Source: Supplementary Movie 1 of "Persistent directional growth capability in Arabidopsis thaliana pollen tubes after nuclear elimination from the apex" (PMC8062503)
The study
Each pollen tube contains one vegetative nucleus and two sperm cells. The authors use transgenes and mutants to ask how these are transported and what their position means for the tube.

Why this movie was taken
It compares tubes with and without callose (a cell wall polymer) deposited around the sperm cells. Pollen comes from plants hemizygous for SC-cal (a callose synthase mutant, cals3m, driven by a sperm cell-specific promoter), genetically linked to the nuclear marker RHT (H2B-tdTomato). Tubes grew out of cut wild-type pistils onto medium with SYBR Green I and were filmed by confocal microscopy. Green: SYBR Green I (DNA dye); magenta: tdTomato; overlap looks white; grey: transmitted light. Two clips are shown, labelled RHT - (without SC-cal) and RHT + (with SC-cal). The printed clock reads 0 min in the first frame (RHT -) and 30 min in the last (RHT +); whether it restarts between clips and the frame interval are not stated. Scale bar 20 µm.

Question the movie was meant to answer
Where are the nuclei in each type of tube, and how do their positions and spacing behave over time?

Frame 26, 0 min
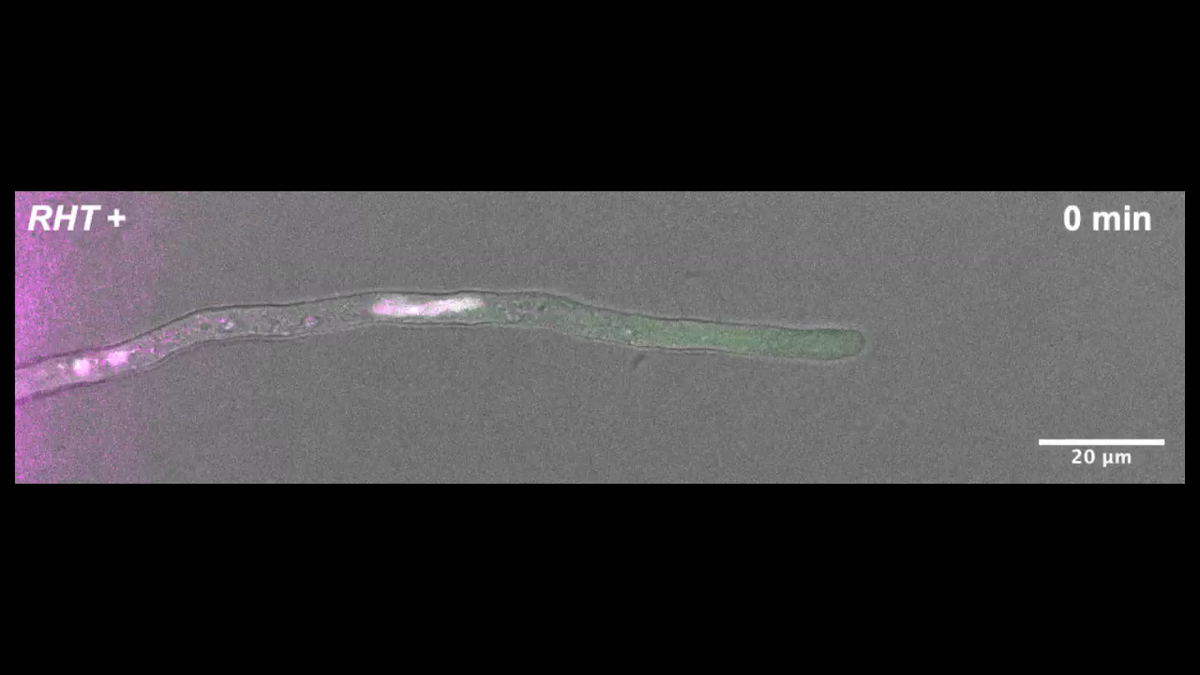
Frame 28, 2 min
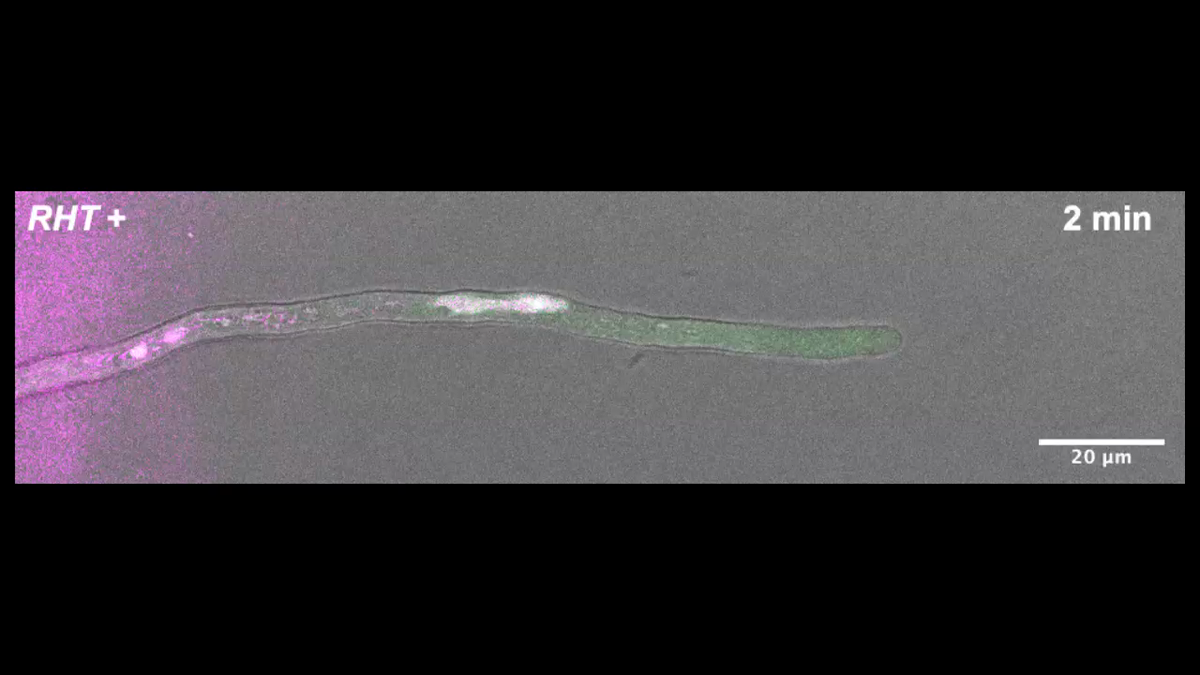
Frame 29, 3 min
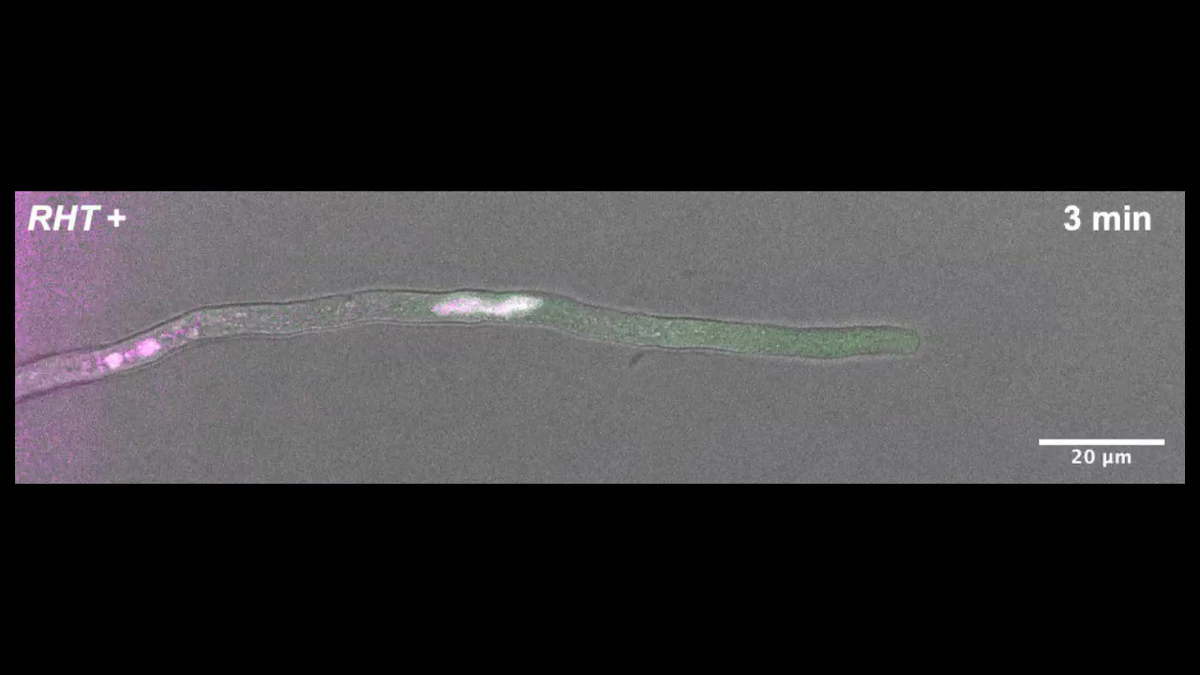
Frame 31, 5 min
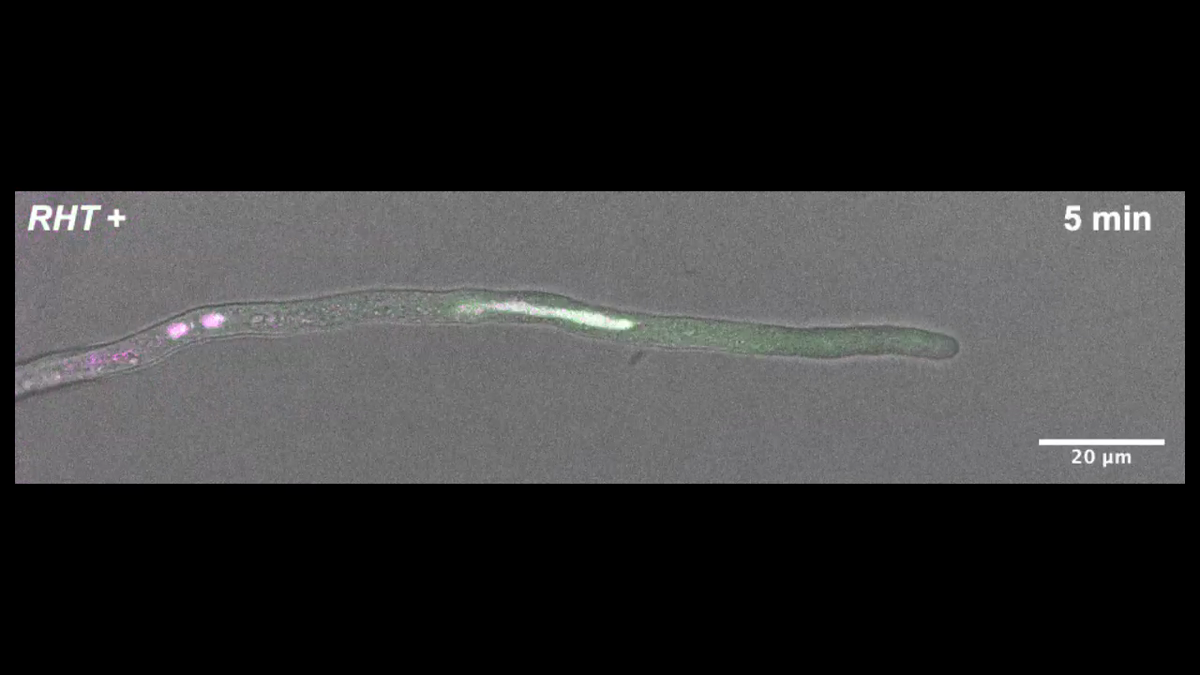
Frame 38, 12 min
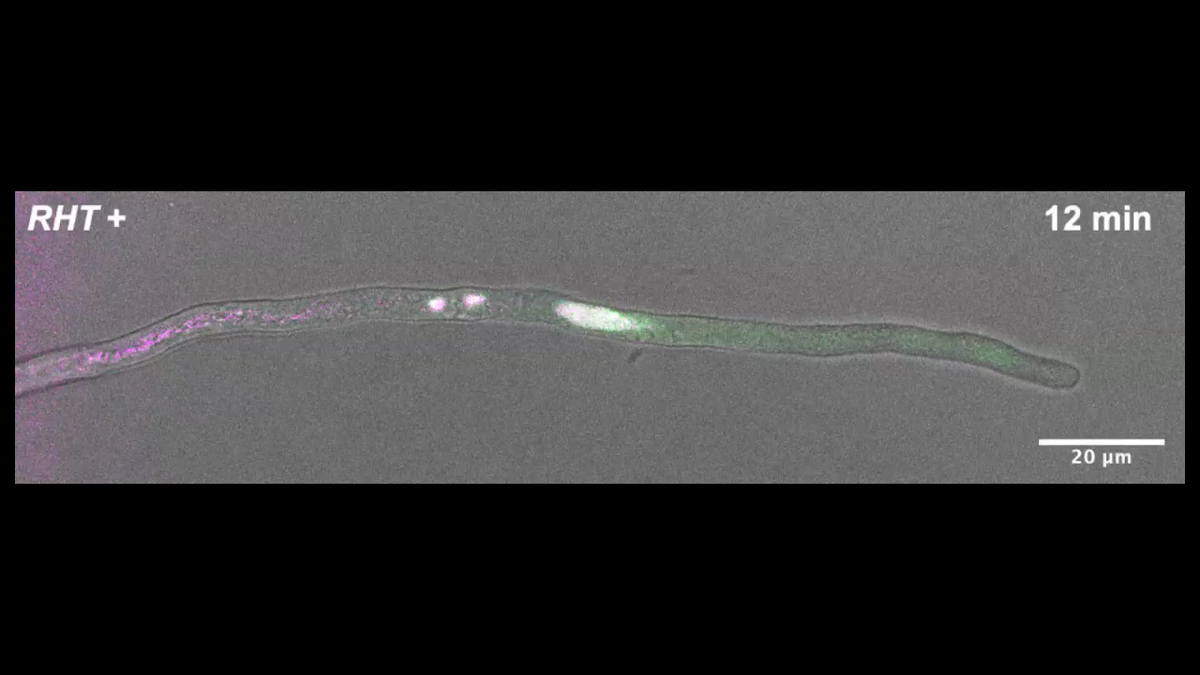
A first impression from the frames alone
With SC-cal inferred, the vegetative nucleus travels without its sperm cells, and close approach does not re-couple them. Seen: the gap from the lead sperm nucleus to the nuclear rear is about 40 µm at 0 min, closes to about 6 µm at 14 min, reopens to about 32 µm by 18 min, closes to about 10 µm at 21 min and ends near 46 µm. In the control it stays about 6-14 µm. The nucleus surges forward with the sperm cells far behind. Established: the two normally travel as a male germ unit. Inference: a callose coat removes or loosens the cytoplasmic link, and the vegetative nucleus has its own means of transport. It is notable that renewed proximity does not restore joint travel. One tube per genotype.

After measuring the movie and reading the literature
Callose-coated sperm lose step with tube nucleus
In one filmed pollen tube inferred to have callose around its sperm cells, the sperm pair and the large tube nucleus drift apart, meet and part again instead of travelling as a fixed convoy, which is what the source paper itself reports and plots.

An Arabidopsis pollen tube normally carries its vegetative nucleus and two sperm cells as a linked convoy. The movie asks what happens when sperm cells are made to wrap themselves in callose. What it cannot test comes first: callose and tether are not visible in it, and there is one tube per genotype.

The first reader's description holds. In the RHT+ tube the gap goes from about 44 µm (4 min) to 3 µm (14 min), 30 µm (18 min), about 9 µm (21 min) and 49 µm (30 min). In the RHT- tube it stays between 3.5 and 11.6 µm. Steps of sperm and nucleus correlate at r = 0.79 in the control and 0.23 in RHT+. The two sperm nuclei stay 6.07 +/- 0.23 µm apart in the same frames, so tracking error, focus or drift cannot produce the swings.

Movie 2 repeats the contrast, making it 2 of 2 RHT+ tubes and 0 of 2 RHT- tubes. Green bridge signal fills the gap in 11 of 11 measurable control frames and none of 22 RHT+ frames, though blur favours the short control gaps.

The main interpretation, lost link and separate transport, is well supported, with callose as cause resting on the paper's genetics and its marker-only control. 'Close approach does not re-couple them' is weaker: one tube, two approaches. After the first, nucleus and sperm leave in opposite directions (+18.9 and -10.3 µm). Against it, they stay within 11 µm for frames 34-41 and step together at r = 0.62 over 34-40. Shuffled steps reach this in some window in 62% of trials, so passing re-coupling is neither shown nor excluded. Nor is this only a nucleus leaving sperm behind: in frames 30-40 the sperm moved 57 µm and the nucleus 14 µm.

None of this is new. The paper shows kymographs of these tubes, plots this gap in Fig. 3i with the same highs and lows, and the control in Fig. 3h. Its text says the distance fluctuated and attributes this to lost tethering; Supplementary Fig. 2d gives populations, and the legend says 'independent movements'. The nearest other paper, PMC7921805, reports independent sperm movement after spontaneous germ-unit disassembly.

What remains are step correlations, and near-normal sperm step size in one tube, which may qualify the phrase 'loss of sperm cell motility'. The tube belongs to the minority whose sperm reached the field and its coat was not imaged, so that is a lead, not a finding.

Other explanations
1. Long thin tether still present: no bridge in 22 of 22 Movie 2 RHT+ frames, opposite motion from a 3 µm gap; an unlabelled thread is not excluded; about 5%. 2. Transient re-coupling when close: r = 0.62 over frames 34-40 is for it; shuffle test (62%) and opposed departure at 40-44 are against it being special; about 20-25%, cannot tell from one tube. 3. Link intact and sperm merely immotile drag: against, sperm outrun VN by 42 µm in frames 30-40; about 2%. 4. Marker effect: against, RHT-only control (Fig. 5f); about 1%. 5. Segmentation, focus or splice artefact: against, SN-SN SD 0.23 µm; below 1%. 6. Spontaneous germ-unit break or a tube lacking callose: breaks are known and a few percent of RHT+ mature grains lack callose (Supp. Fig. 1g), but controls are almost all normal in Fig. 3e; about 2%. Rivals 2 and the main account are not exclusive.

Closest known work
PMC8062503 (source; opened): same tube, same curve, same explanation. PMC7921805 (Schattner 2021; passages opened) is the nearest other paper: on occasional germ unit disassembly Arabidopsis sperm are transported independently with the same bidirectional pattern; same independence and kept motility, but spontaneous and without callose. PMC9729840 (passages opened): same group, SC-cal sperm usually basal, probably from lost motility. PMC11211427 (passages opened): cytoskeleton and VN oscillation; no callose mutant in the passages read. Left as new: only step correlations and sperm step size in one or two tubes. PMC4765795, PMC7529407, PMC11828830, PMC11286290: search openings only.

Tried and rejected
Near/far split of RHT+ step correlation: r 0.28 under 12 µm (n = 10) vs 0.23 farther (n = 16); too few to exclude weak coupling. Windowed correlation found r 0.62 in frames 34-40, against my reading, but not above shuffled expectation. Lags -2 to +2 show no delayed following. The last step carries much of the RHT+ correlation. Frames 26-29 left out of step statistics because sperm merge with the magenta halo. Merged Movie 2 control frames dropped, which biases that control against zero gaps. Bridge test in Movie 2 is open to blur in short control gaps.

